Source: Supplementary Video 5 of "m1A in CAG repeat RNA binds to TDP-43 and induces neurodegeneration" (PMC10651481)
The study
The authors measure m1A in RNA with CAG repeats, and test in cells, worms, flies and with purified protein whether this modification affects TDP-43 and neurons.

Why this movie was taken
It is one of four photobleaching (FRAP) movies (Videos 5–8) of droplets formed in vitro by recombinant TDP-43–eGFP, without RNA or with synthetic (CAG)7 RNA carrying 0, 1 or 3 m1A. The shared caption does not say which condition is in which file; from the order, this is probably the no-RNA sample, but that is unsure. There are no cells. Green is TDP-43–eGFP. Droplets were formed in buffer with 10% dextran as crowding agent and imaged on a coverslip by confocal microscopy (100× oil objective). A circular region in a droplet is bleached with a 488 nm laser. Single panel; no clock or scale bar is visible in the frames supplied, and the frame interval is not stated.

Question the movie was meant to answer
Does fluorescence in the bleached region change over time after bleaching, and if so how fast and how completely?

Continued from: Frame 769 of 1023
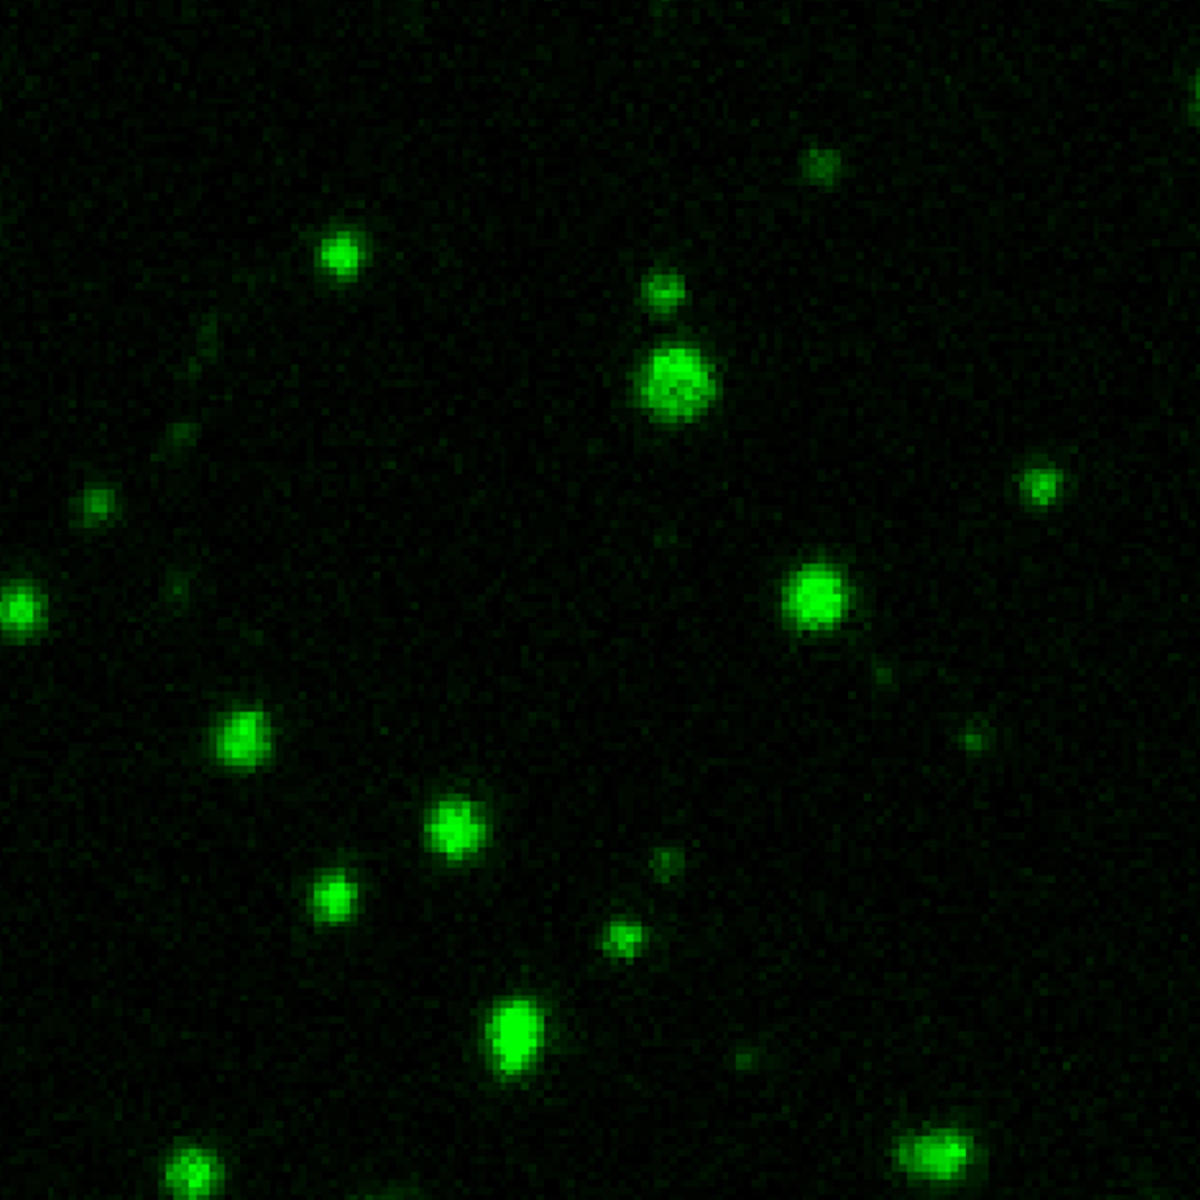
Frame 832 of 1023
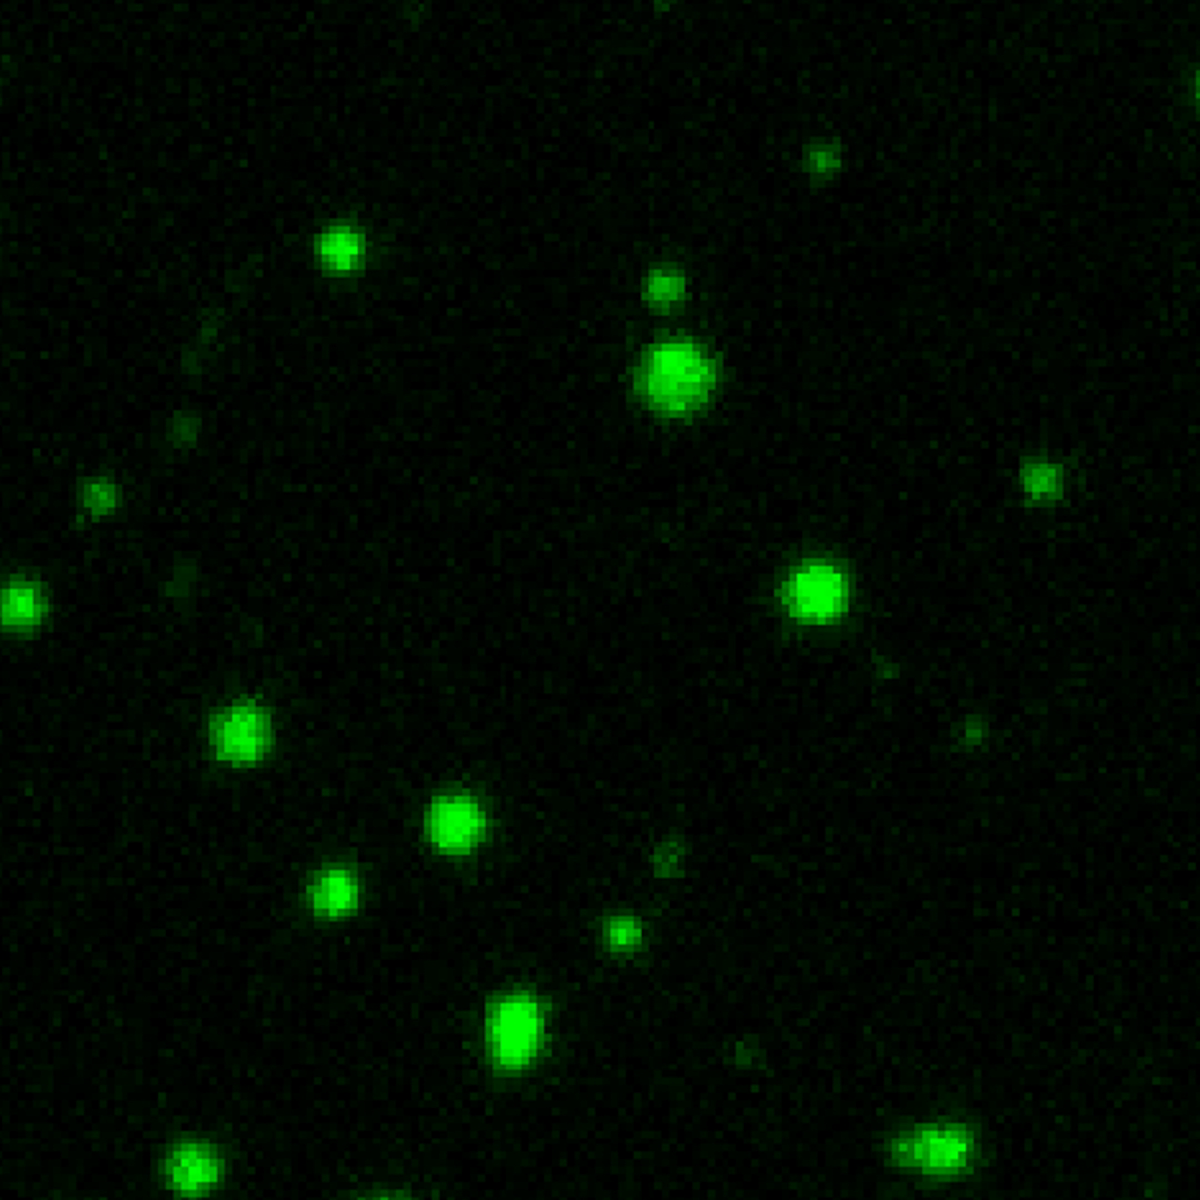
TDP-43 in the half-dim droplet has stayed broadly recovered, with no further gain of its own. Its eGFP signal grades gently from the former cap to the opposite side, which still carries only about three quarters as much. The image looks smoother and brighter here, but the unbleached droplets brighten together by nearly a tenth, so the change comes from focus, illumination or image scaling, with the brightest regions close to saturation. Relative to those droplets, this one stays at about twice its starting signal.

The droplet is still duller than the brightest unbleached ones. A gradient that persists while total signal has levelled off would fit a slowly exchanging fraction, or dense-phase mixing too slow to finish; a pool depleted by the bleach could add to the deficit. The frames do not separate these.

The droplets drift together without fusing, and neither elongated body has changed shape.

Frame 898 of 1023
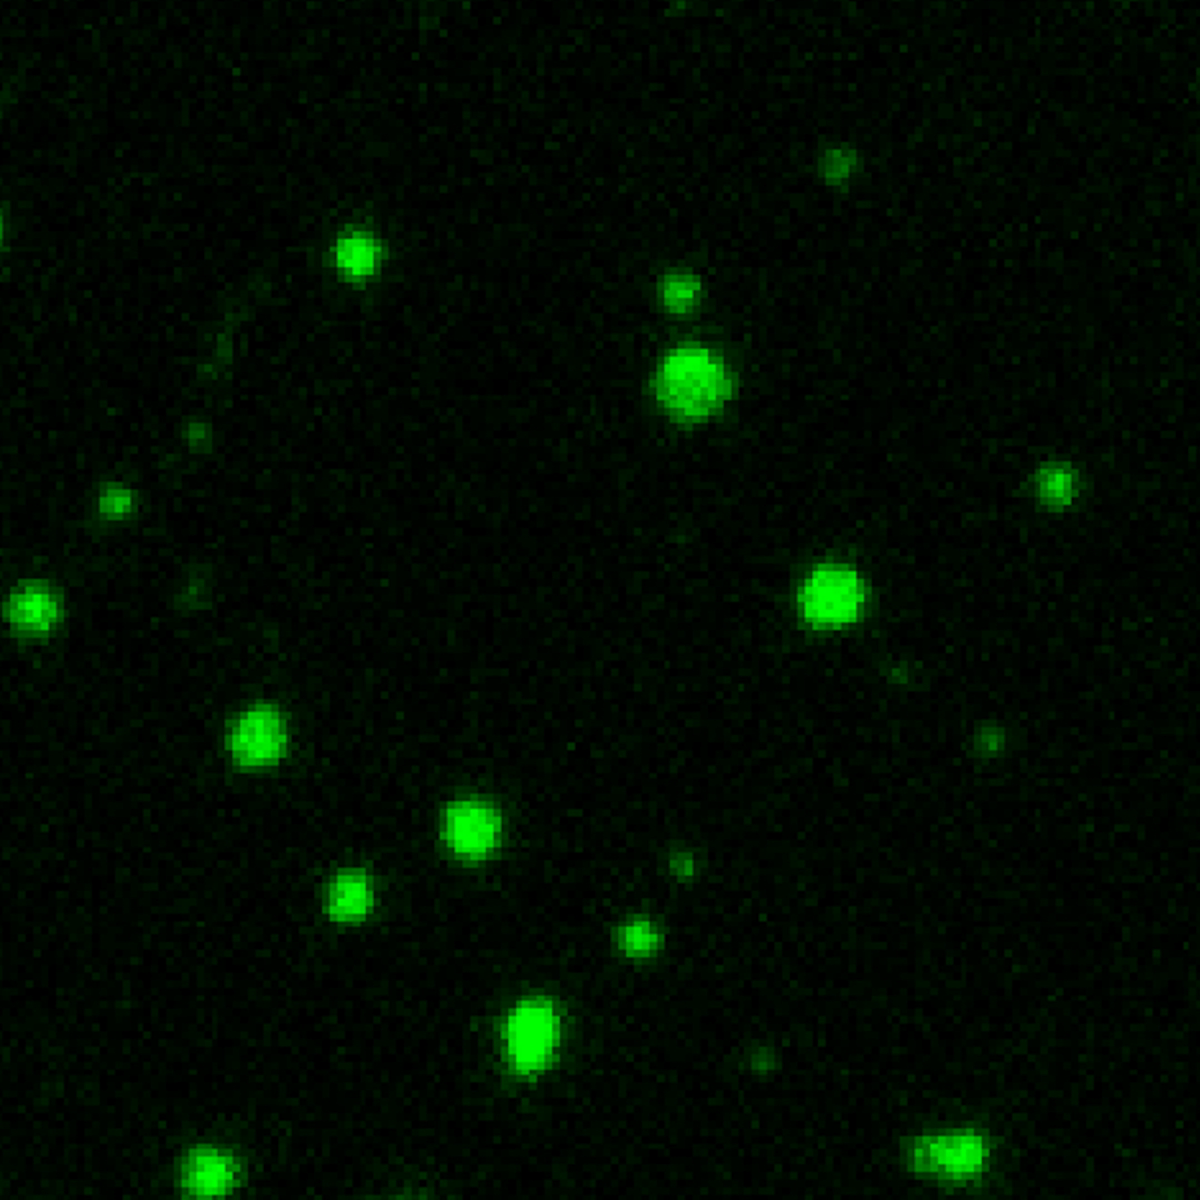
TDP-43 in the half-dim droplet is at a plateau. Its eGFP signal looks broadly even, but the side that began dark still carries about three quarters of the signal on the former cap side, a larger difference than the unbleached droplets show between their own halves. Fluorescent protein has therefore reached all of the imaged dense phase, so the condensate is not a fully arrested gel, yet it has not evened out completely. A slowly exchanging fraction or very slow mixing could each leave that gradient.

Its brightness relative to the unbleached droplets has not risen since frame 832. The total is still about twice the starting level with the former cap side no dimmer than at first, so internal mixing of a closed, depleted pool does not explain the recovery; supply from solution or from outside the focal plane probably contributed, and has now slowed or ended.

The unbleached droplets are again slightly brighter together, which is imaging rather than uptake. The droplets drift without fusing, and the elongated bodies have not rounded.

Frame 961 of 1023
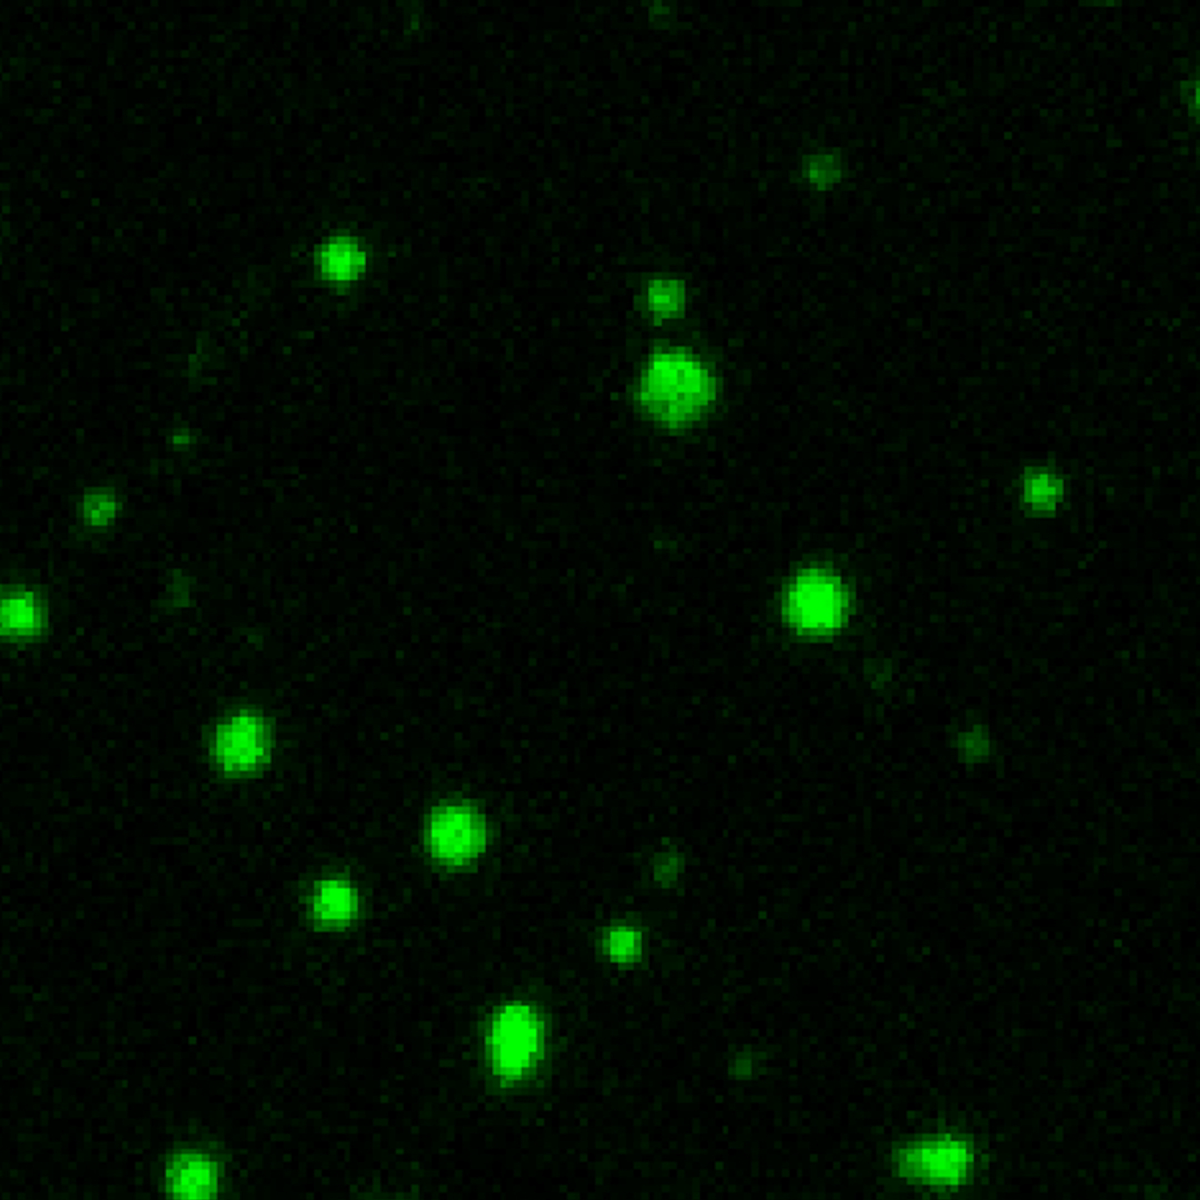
TDP-43 in the half-dim droplet stays broadly recovered, with no further gain visible. Its eGFP signal is slightly patchier than at frame 898, and the side that began dark carries about two thirds of the former cap side's signal. The slight widening of that gap is probably noise, but it confirms that a gradient remains, so part of the protein mixes slowly or hardly at all. Relative to the unbleached droplets, the whole droplet still holds about twice its starting signal.

The droplet remains duller than the large unbleached ones, which hold their signal. Supply of fluorescent protein now just maintains the level reached, or has stopped. Several faint droplets have dimmed, more likely through focus than dissolution. The small neighbour stays separate, and neither elongated body has rounded, so droplet shapes add no evidence of flow.

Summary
Purified TDP-43–eGFP partitions strongly into dense droplets, where weak, reversible contacts are known from other work to hold it together. Without cells or added energy, molecules should move only by diffusion, flow and binding. At frame 1 one droplet, very probably bleached before the movie began, has a bright cap and a dim side with about a quarter of the cap's signal. The file holds only 16 distinct exposures, each for about 64 frames. Fluorescence returns in steps: little by 130, a first gain by 193, further gains by 385 and 448, a pause through 577, the largest gain by 640, then a plateau.

Relative to the unbleached droplets, the dim side gains three- to four-fold and the whole droplet about two-fold. The cap never dims; it ends brighter. Mixing in the imaged plane alone would dim it, so unbleached protein probably also entered from solution or from outside the focal plane. The unbleached droplets stay steady until 577, dip at 640 and brighten together by about a fifth late on, so focus or intensity changes affect the later part. No droplets fused, and neither elongated body rounded.

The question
The movie answers it partly. Fluorescence in the bleached region rises: the dim side goes from about 0.26 of the cap's signal at frame 1 to 0.55 by 448 and roughly 0.7–0.75 from 706, with no relative gain after that. Halves of unbleached droplets match to within noise, so the remaining gradient is real. Recovery is substantial but incomplete, and the droplet's pre-bleach brightness is unseen. Without the bleach event or a frame interval, I cannot give a half-time in seconds or a mobile fraction. The movie alone cannot show any effect of CAG RNA or m1A.

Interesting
First, the bleached droplet gains total signal while its cap brightens. In half-bleached liquid condensates the unbleached half normally dips as it mixes with the bleached half [PMC9758202]. No dip appears here, which could mean entry from solution, a cap that was itself partly bleached, a focus change, or recovery of dark-state eGFP. In one sister movie the bleached region hardly fills relative to other droplets, which argues against dark-state recovery as the main source if the settings were the same. Confidence is moderate to low. Bleaching whole droplets, alongside a chemically fixed control, would help separate these.

Second, the elongated bodies keep their shape while protein apparently exchanges inside another droplet. Full-length TDP-43 often forms gel-like droplets that do not fuse [PMC12930980], so molecules may exchange faster than the droplets relax, or glass adhesion may pin them, or they may be touching pairs. The persistence is clear, the cause is not. Passivated glass, z-stacks and optical-tweezer fusion would test this.

Third, a faint arc of TDP-43 signal with small spots runs between two droplets throughout the movie, without fading or growing. It could be protein on a fibre or scratch, or an early fibril. Confidence is low. Brightfield imaging, an amyloid dye and electron microscopy could distinguish these.

